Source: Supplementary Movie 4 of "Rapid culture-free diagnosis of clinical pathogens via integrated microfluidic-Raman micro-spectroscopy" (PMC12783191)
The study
The authors build a microfluidic device meant to pull microbes out of patient samples without culture, so that single cells can be identified by Raman spectroscopy. The sample is desalted, then flows over electrodes where an alternating (AC) voltage creates a non-uniform electric field intended to hold cells by positive dielectrophoresis.

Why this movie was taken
It is one of a set testing the chip on different species. Here the cells are Klebsiella aerogenes, a Gram-negative clinical isolate, about 5000 CFU/ml in deionised water, stained with BactoView Live Red and imaged for red fluorescence. The single view shows the interdigitated electrode (IDT) array, with electrodes 20 µm wide; the paper does not say whether the lighter or darker stripes are the electrodes. Flow is 200 µl/min (the movie legend prints mL/min); flow direction is not stated. AC is 40 V, 100 kHz, on at 5 s and off at 125 s. The printed clock runs from 1 to 130 s over 130 frames, about 1 s apart. No scale bar.

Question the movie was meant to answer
How do K. aerogenes cells behave over the electrode array before, during and after the AC voltage is applied?

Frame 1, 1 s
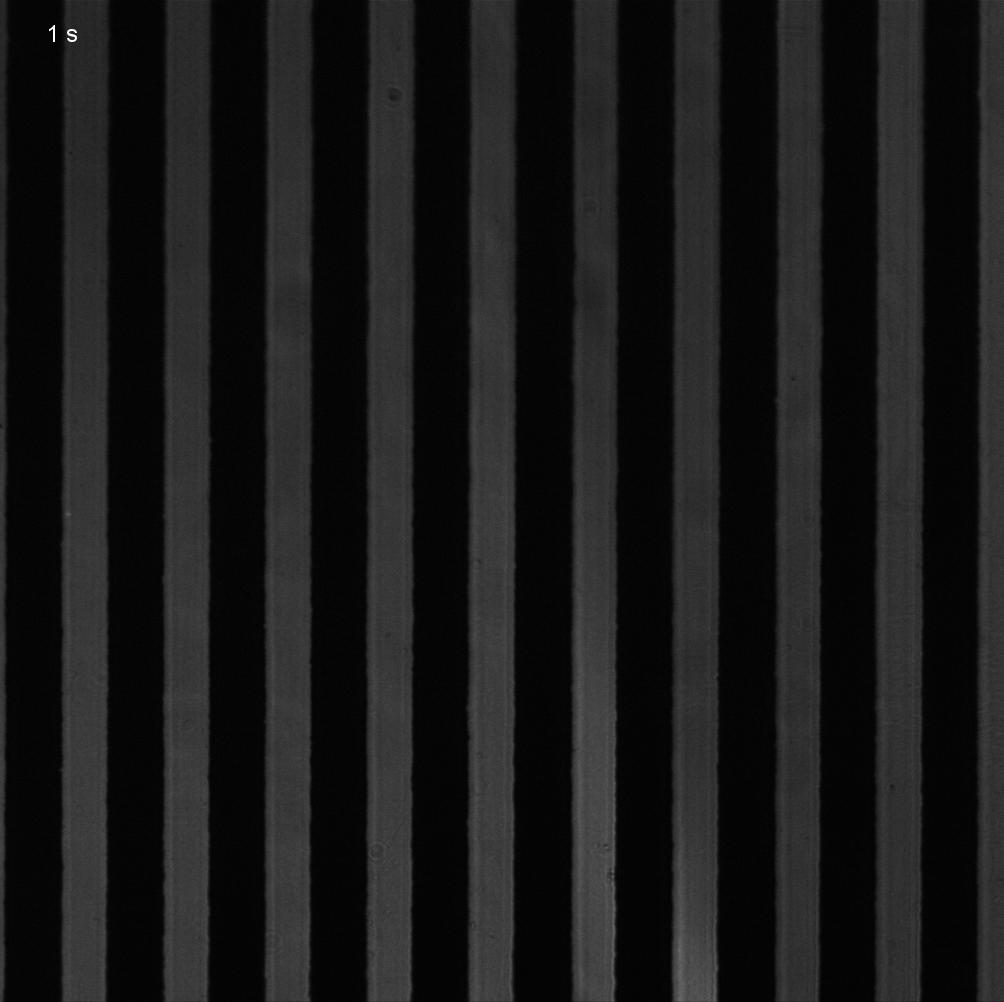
The system is a sparse suspension of *Klebsiella aerogenes*, a rod-shaped Gram-negative bacterium, carried over interdigitated electrodes. BactoView Live Red, a DNA-binding dye that enters cells, should make each bacterium a small fluorescent body. At the stated density and flow, only about 17 culturable cells enter the whole chip each second, so few should cross this view at once.

Each cell has an ion-rich cytoplasm inside a thin insulating membrane, surrounded by a charged outer envelope. In deionised water, mobile ions in and around the cell can make it more polarisable than the medium. In other work on bacteria, such cells are drawn toward the strongest field, usually within several micrometres of electrode edges (PMC6175930). At 100 kHz, envelope and surface ions probably contribute much of this response, because the membrane still partly screens the cytoplasm. The experiment asks whether that pull can overcome drag, and whether cells leave when it stops.

The AC is still off, and apart from one faint point at a stripe border, no stained cell sits on the stripes or along their edges, so the array starts essentially free of captured bacteria. Soft brightness variations within the lighter stripes are more likely uneven background than out-of-focus cells. One frame does not show whether cells are passing through.

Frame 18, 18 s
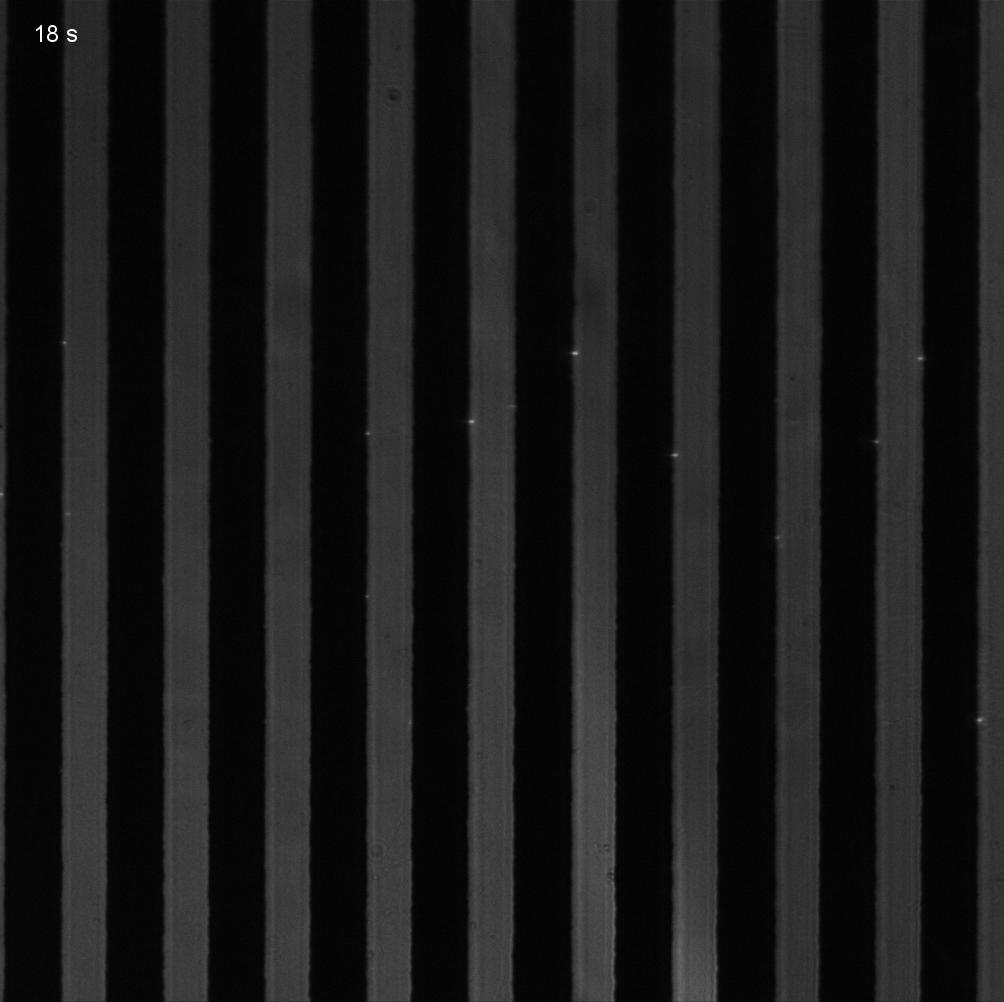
The AC field is now holding bacteria where it should be steepest. With the voltage on since 5 s, stained cells have begun to stop along the stripe borders: none new at 7 s, one or two by 9 s, ten by 12 s, and about fourteen by 18 s. Most arrive singly, and nearly all stay put once caught, so the pull on them exceeds the drag of the flow. This fits positive dielectrophoresis at electrode edges. Chance sticking should also scatter cells across the stripe faces, though only about 4 s without voltage are available for comparison.

About eleven of the fourteen sit on the same side of the lighter stripes, probably because flow makes one edge likelier to catch them. Several brighter bodies lie across the border, perhaps rods aligned with the field, but the optics may exaggerate this. Cells in transit are not resolved, so capture efficiency is unknown.

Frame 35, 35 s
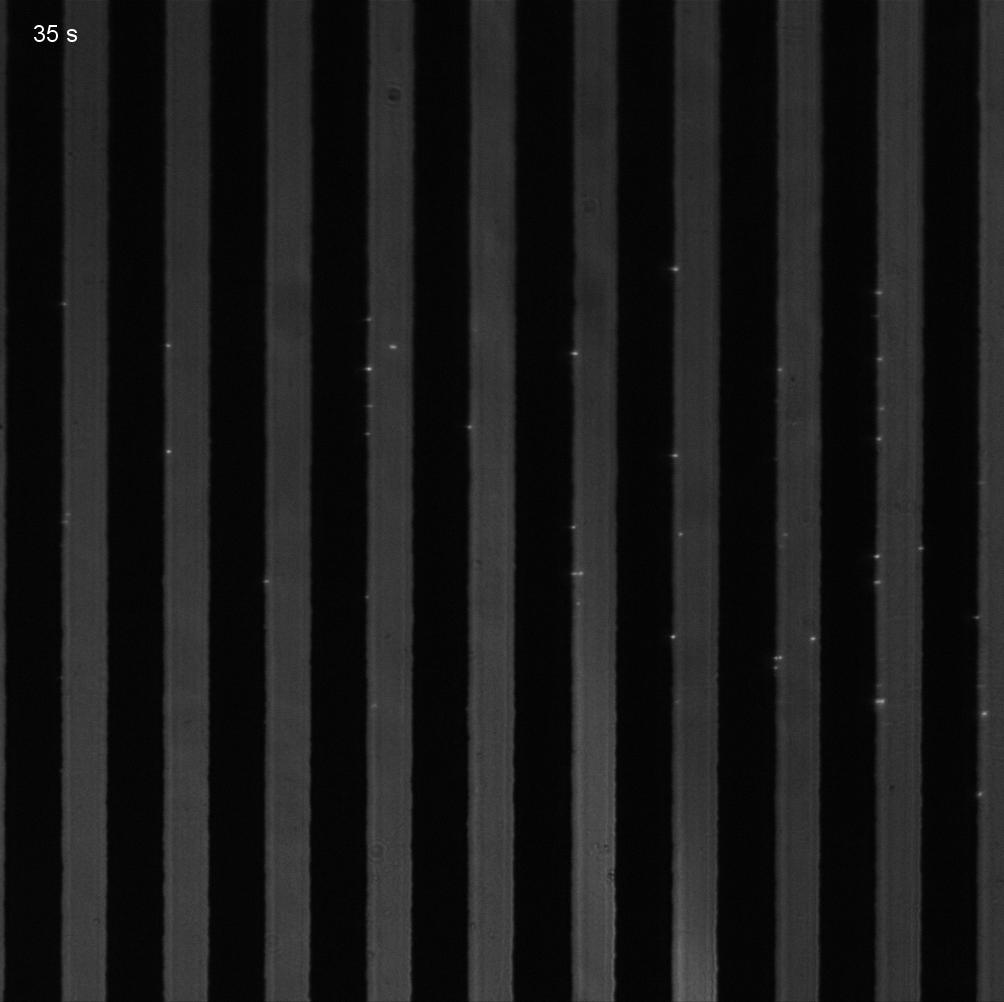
The field keeps collecting *K. aerogenes*: the captured population has roughly tripled, from about fourteen bodies to about forty-five. New cells still settle mainly along the favoured border of each lighter stripe, and most stay for many seconds, so trapping outlasts the initial switch-on and these edges are not yet visibly saturated.

Trapping is not always permanent. Between 18 and 19 s all three cells on the sparse borders, on three different stripes, vanish together while three appear directly across the same stripes. One of these later apparently moves to the next stripe's favoured border. Matching levels, and brightness alike before and after, suggest drag pulls weakly held cells loose and the next strong-field edge recatches them. Flow therefore probably runs across the stripes, making the favoured border the downstream one. Three simultaneous releases also hint at a shared trigger, such as a brief surge in flow or dip in field, which the movie does not measure.

A few bodies rest on stripe faces, one for at least 8 s, perhaps through surface adhesion. Close pairs have also formed, probably by separate arrivals or dipole attraction; division is too slow.

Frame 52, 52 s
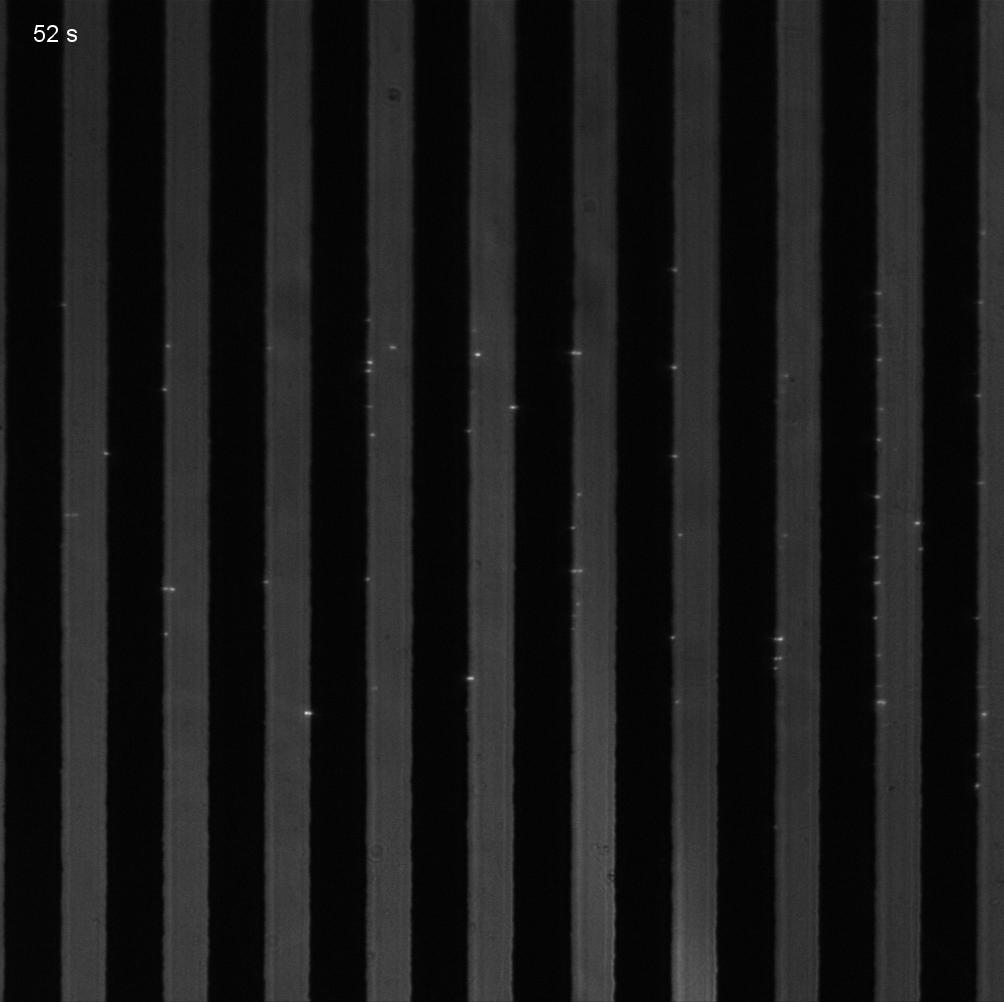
The field is still accumulating *K. aerogenes*, from about forty-five resolvable bodies to about seventy, and the favoured borders keep gaining cells. At this density, trapping shows no sign of saturating.

Handoffs between edges now support the proposed flow direction. One cell on a sparse border crosses its lighter stripe to the favoured edge within 3 s, and a bright cell elsewhere seems to do the same. Another leaves a favoured border as one appears at the same level across the darker gap, on the next stripe's sparse border. All three shifts run the same way, as drag-driven release and recapture would predict, although identities are inferred from position.

A few cells seem to step several micrometres along a border without leaving it, probably because the field gradient pins them across the edge but only weakly along it. Two favoured-border cells gain close neighbours within about 3 s, again too fast for division; induced dipoles may help draw them together.

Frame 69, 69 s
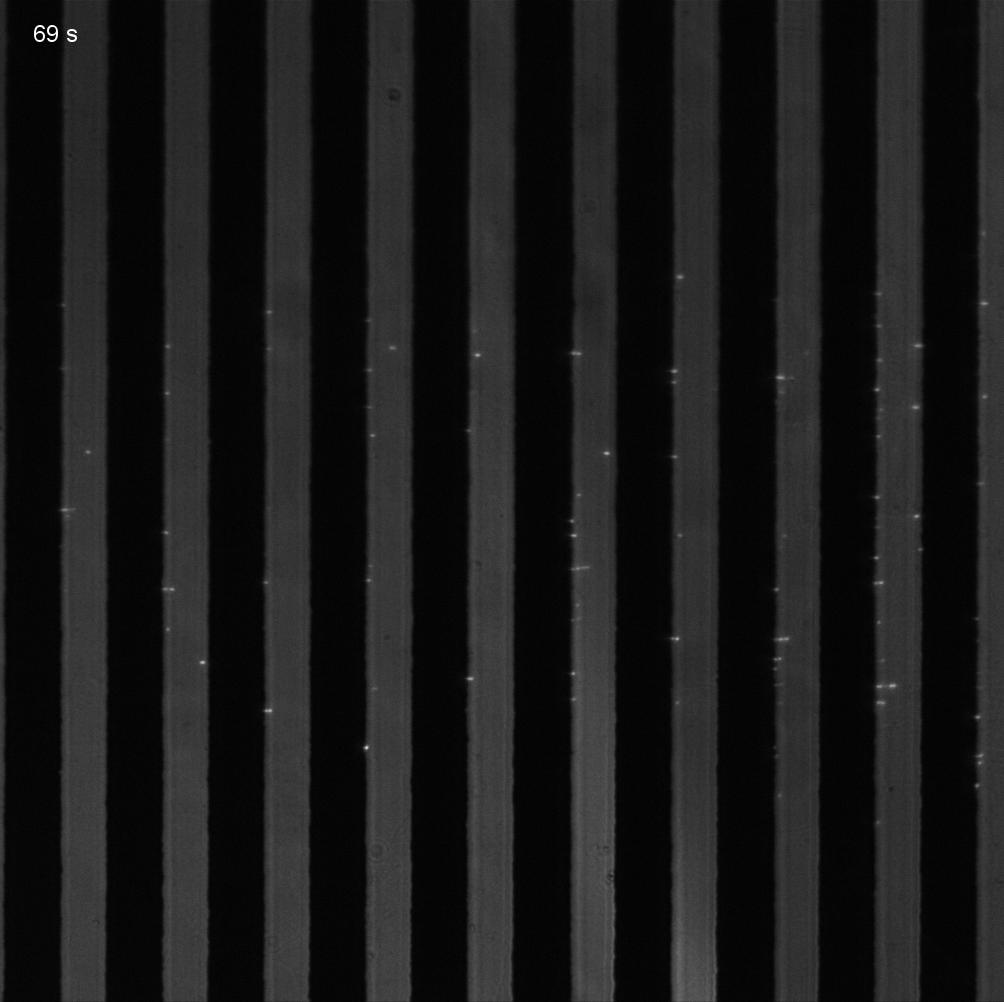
The AC field continues to load the array, but the two kinds of border hold cells differently: resolvable *K. aerogenes* rise from about seventy to nearly one hundred, and most favoured-border cells stay.

Three of the five sparse-border cells, on three stripes, let go together at about 61 s after several seconds with few losses. One lands directly across its lighter stripe; another stops halfway and stays there at least 8 s, perhaps slowed by surface contact. The third vanishes without a clear recapture. At 61 s each old position keeps just over a third of its earlier brightness, and the first two cells already glow at their new positions, so all three were probably released at the same moment within one exposure. A brief change in flow or field shared by the array would explain this better than three independent slips. New sparse-border arrivals follow, so many of these look like temporary holds.

Both traceable moves again run toward the favoured border. Captured cells are densest on the stripes that would be upstream and thin out downstream, as expected if earlier edges deplete the stream, although uneven delivery could do the same. Nine in ten lie within about half of the stripes' visible length, so cells probably arrive as a confined stream.

Some bodies extend farther across the edge. One lengthens at 61 s as a neighbour from the opposite border fades, too fast for growth; field-aligned end-to-end chaining is likely, but individual cells are not resolved.

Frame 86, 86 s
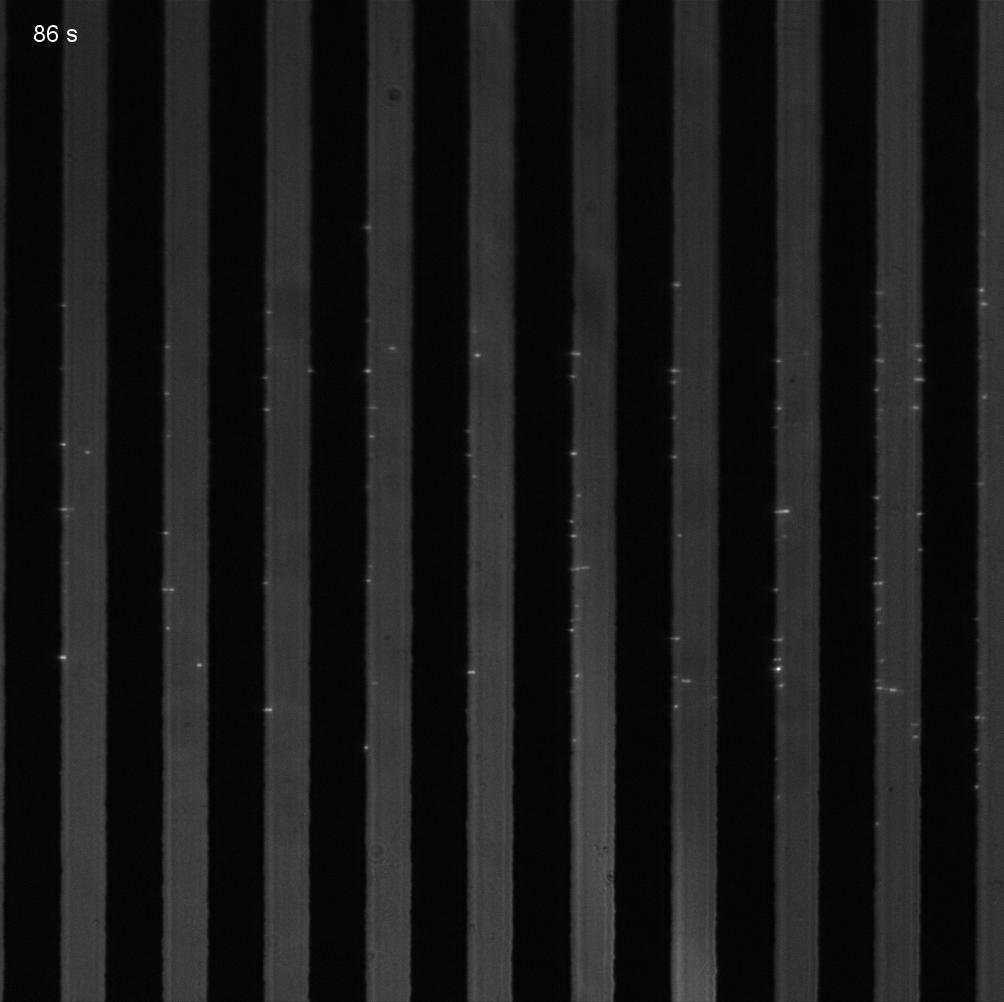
The AC field still captures more *K. aerogenes* than the flow strips away, raising the resolvable bodies from nearly one hundred to roughly 120, with no clear plateau. Redistribution again comes in bursts. Between 73 and 74 s, two cells caught on the sparse border of the stripe farthest downstream and a bright cell on another stripe all cross to their favoured borders at once, keeping their level and nearly their brightness. A second burst of losses follows at 83 to 84 s. Shared timing on separate stripes points to a common trigger, perhaps unsteady flow or voltage.

Chain-like groups seem less secure. One elongated body leaves a favoured border without a clear recapture. Another shortens as a cell appears at the same level across the darker gap, on the next downstream border, as if the chain shed a member. Cells farther from the edge probably feel a weaker field gradient and more drag.

My earlier view of sparse-border cells as temporary holds was too broad: on one upstream stripe, four stay near their positions for 17 s and several join them. Local field strength, cell polarisability or adhesion could explain this; only switching off the voltage can help separate trapping from sticking.

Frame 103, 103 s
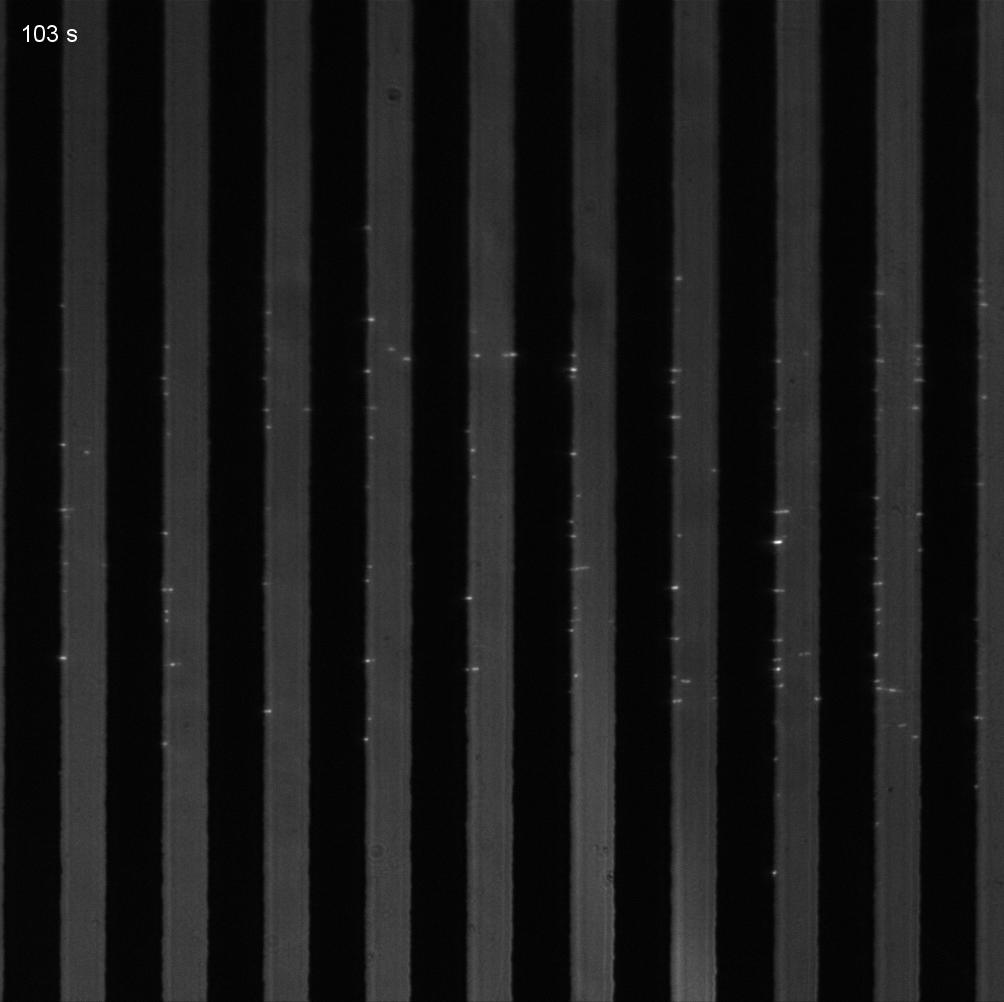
The AC field keeps adding *K. aerogenes*, with resolvable bodies rising from roughly 120 to about 140. Most held cells barely move. The two favoured borders farthest upstream have stayed near thirty bodies since about 69 s, while the three farthest downstream have risen from about fourteen to twenty-five. Some cells evidently get past the upstream edges, either because each edge captures only part of the stream or because the first edges now lose about as many as they catch.

Drag is still sorting the weakly held cells. One cell lodged near a sparse border moves over half its stripe within 3 s, then stalls on the face, probably in contact with the surface. Another waits on a sparse border for several seconds before disappearing, and a cell then appears nearly level on the favoured edge. As an elongated favoured-border body shortens, a bright one appears at the same level across the gap, again consistent with a chain shedding a member.

The upstream sparse-border cluster largely persists, now for about 34 s, so long holding there is not unusual. Whether field or adhesion holds it remains untested while the voltage is on.

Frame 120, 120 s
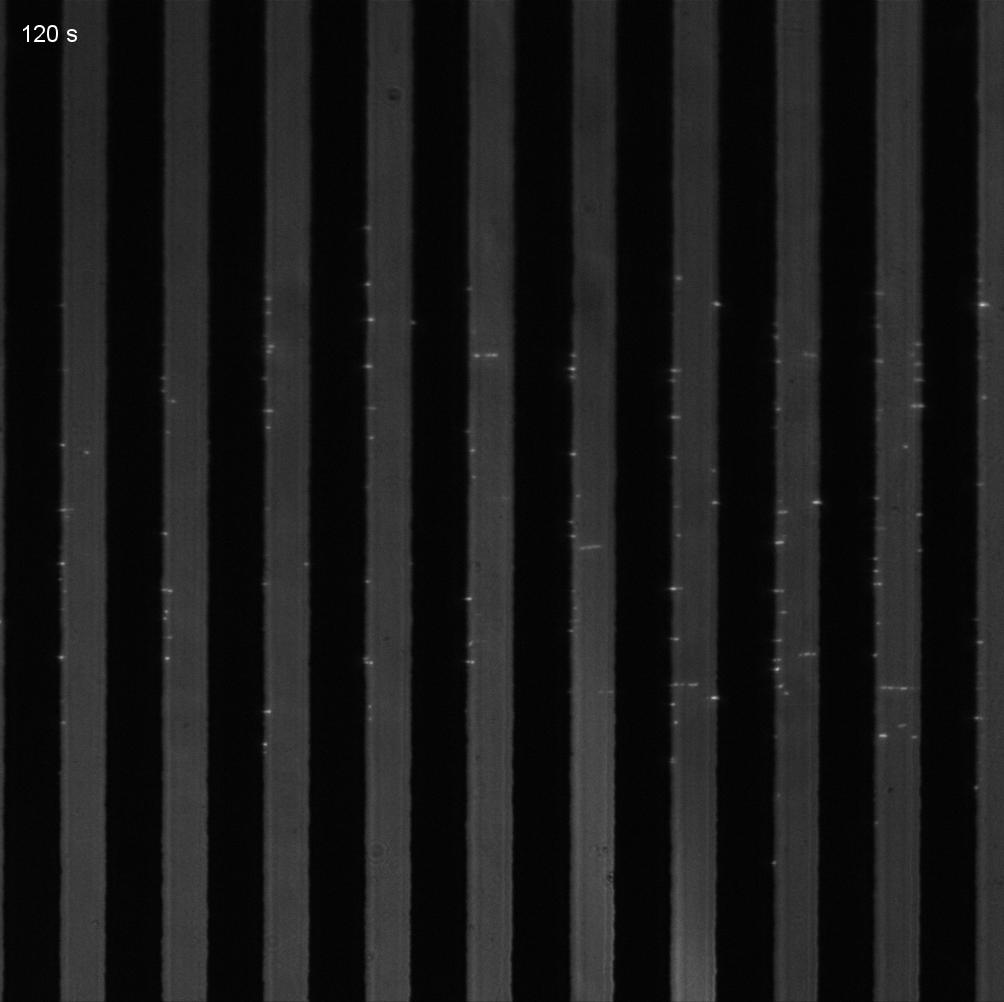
The AC field is still loading the array at its earlier pace, from about 140 to about 160 resolvable *K. aerogenes*, but the main event is a burst of rearrangement. Between 108 and 109 s about eighteen bright bodies vanish from their places and as many appear elsewhere, on most of the stripes, whereas one to three losses per second is usual. The imaged stripes do not shift, so the cells themselves moved. A brief surge in flow or lapse in field shared by the array is the likeliest trigger; neither is measured here. Most cells hold or are recaptured at once, because the total barely changes.

The burst shows which holds are weak. Two sparse-border cells cross to the favoured edge of their own stripes. A bright sparse-border cell crosses about half its stripe and stops in line beside a cell near the favoured edge, remaining there for at least 11 s. An elongated body jumps several micrometres along its stripe and settles on the face, so not all movement runs downstream.

Rows along the field direction lengthen on two upstream stripes during the interval, one almost spanning its stripe. This strengthens the case for chaining, probably because polarised cells attract end to end.

Downstream favoured borders keep filling while the two farthest upstream gain none. The upstream sparse-border cluster mostly persists, now about 51 s; field holding and adhesion remain unseparated.

